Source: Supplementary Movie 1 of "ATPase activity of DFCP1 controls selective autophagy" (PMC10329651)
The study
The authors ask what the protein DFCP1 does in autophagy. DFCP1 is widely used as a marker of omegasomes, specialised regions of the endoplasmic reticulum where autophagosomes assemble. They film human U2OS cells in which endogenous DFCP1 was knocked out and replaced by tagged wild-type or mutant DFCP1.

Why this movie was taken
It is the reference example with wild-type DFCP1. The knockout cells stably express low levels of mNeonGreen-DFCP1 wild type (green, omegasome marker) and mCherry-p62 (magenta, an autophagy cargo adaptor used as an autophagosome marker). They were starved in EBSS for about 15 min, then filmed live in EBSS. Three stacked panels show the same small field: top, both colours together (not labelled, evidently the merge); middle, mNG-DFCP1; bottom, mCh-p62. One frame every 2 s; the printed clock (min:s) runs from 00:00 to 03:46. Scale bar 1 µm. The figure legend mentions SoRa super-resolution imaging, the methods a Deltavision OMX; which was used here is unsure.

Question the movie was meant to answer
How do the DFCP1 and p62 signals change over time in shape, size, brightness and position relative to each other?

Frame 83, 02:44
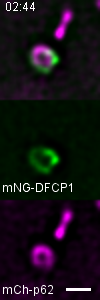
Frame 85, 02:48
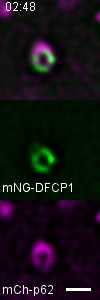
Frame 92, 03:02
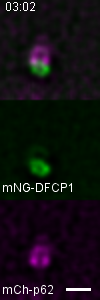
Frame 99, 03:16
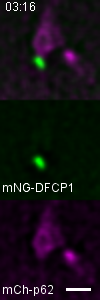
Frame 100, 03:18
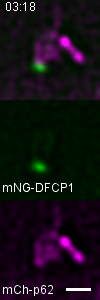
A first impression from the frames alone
The DFCP1 ring behaves like a collar that slides from around the shell to one pole while tightening. Seen: the ring surrounds p62 concentrically, then at 02:54 appears as two nearly parallel bars with p62 between them and projecting beyond. At 03:00 to 03:02 it is a smaller ring at the shell's base, and by 03:08 to 03:16 a compact bar or spot at one pole. The shell stays wide. This geometry suits a hoop or collar moving along the shell better than a full DFCP1 coat dissolving everywhere. Inference: the hoop may follow the phagophore rim or an ER collar, so contraction could accompany closure or constrict a neck. DFCP1's ATPase activity could contribute, but this wild-type event does not test that. In other cells phagophores may already be closed while the omegasome is large, which would favour an ER collar over the rim.

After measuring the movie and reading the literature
DFCP1 ring moves to one end and closes
A ring of the protein DFCP1 that first surrounds a forming autophagosome ends up at one end of it and shrinks to a spot, which is the sequence the paper itself draws and measures.

When a cell starves, autophagosomes grow out of ring-like ER regions marked by DFCP1. The first reader saw that ring behave like a collar: around the p62 shell first, then at one pole, tightening as it went. 

What could not be tested comes first. These are single-plane movies without rim or ER labels, so true sliding, extrusion of the cup from a fixed ring, and tipping of the pair were not separated, and no cause of tightening was tested. 

The observation itself holds in this one measured event. At frames 70-80 the ring is nearly concentric with the shell. Between frames 85 and 99 the distance between centres grows from 0.33 to 0.70 µm, unevenly, the DFCP1 outline shrinks from 1.09x0.95 to 0.61x0.41 µm, and the shell does not steadily narrow. The 'two bars' at 02:54 are the sides of one oval loop. Displacement leads; the abrupt collapse comes at frames 94-96. A weak DFCP1 outline stays on the shell, in most of these frames above what bright p62 spots give in the green channel. 

The six movies hold 9 independent events; Movie 2's wild-type panel is this event again, shifted six frames. By eye DFCP1 ends compact in 9 of 9, but a ring or bar pair at the shell's base is resolved in only 4 of 9: this one, Movie 4 wild type and K193A, and Movie 5. In Movie 3 DFCP1 largely coats the LC3 shell before becoming a polar spot, which speaks against a pure hoop. The others are irregular, too faint, or show only the end. 

The best explanation remains a ring at the mouth of a cup that pushes out, probably tips, and closes. A uniform dissolving coat does not fit this event. Tipping may account for much of the apparent slide, though not for the final shrinkage. 

This is the source paper's own reading. Fig. 3b draws these stages. The text says the phagophore extrudes out of the ring, the shrinking omegasome stays connected, and weak DFCP1 on the autophagosome leaves last. Fig. 3a has 3D images of fixed cells; Fig. 3d-g and S4 measure diameters and mutants; the Discussion compares it to Dynamin at necks and speculates about sealing. The authors' summary repeats it. 

What is left is small: separation against time, and a 40-53% loss of signal during closure, depending on the starting frame, in one event with display-scaled data. I score the finding as real, its geometry partly supported, and already in the source paper.

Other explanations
1. Uniform DFCP1 coat dissolving everywhere: about 5% for Movie 1. Against: a discrete loop remains while most signal leaves the shell. For: a faint shell pool fades, and Movie 3 looks coat-like for part of its course. 
2. Ring and shell at different depths from the start, the apparent slide being largely the pair tipping over: about 40% as a large contributor; overlaps with the best explanation and is one of the first reader's own refuters, not excluded. The ring's axis ratio falls from 0.87 to 0.69 between frames 85 and 92, as tipping predicts. Tipping alone does not explain the later fall of the long axis from 0.94 to about 0.6 µm. 
3. Focus change or drift: about 5%. Colours move relative to each other and other events show the sequence, but a focus change cannot be fully excluded as the cause of brightness changes. 
4. Phagophore rim or ER collar: cannot tell; no marker for either.

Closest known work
PMC10329651 (source, opened) is the nearest: same event, same reading; what is left is the separation-versus-time measurement in one event. 
PMC10761139 (opened): authors' summary; at maximum size the phagophore starts to extrude and the omegasome gradually constricts to one or two dots. Same. 
PMC11555699 (opened): review; DFCP1 constricts omegasomes, suggesting extrusion; cites cryo-ET of phagophore rims touching omegasome-like structures distinct from ER cisternae. 
PMC9562894 (opened in part): says earlier live imaging suggested the phagophore is open at the largest omegasome diameter and closes after it decreases, and set out to test this by CLEM; I did not read its answer, so the first reader's remark on early closure is unchecked. 
PMC6739445 and PMC10762205 (abstracts only): related, not compared.

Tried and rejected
First two segmentations gave broken outlines and were replaced by the 20% filled outline; a check also crashed. Bleed-through as main source of the shell signal: rejected for frames 89-96, not for the last frames. Movie 2 WT as an independent repeat: rejected. Two separate bars at 02:54: rejected. Sliding versus tipping: cannot be separated in one plane. Bleaching was not measured separately.

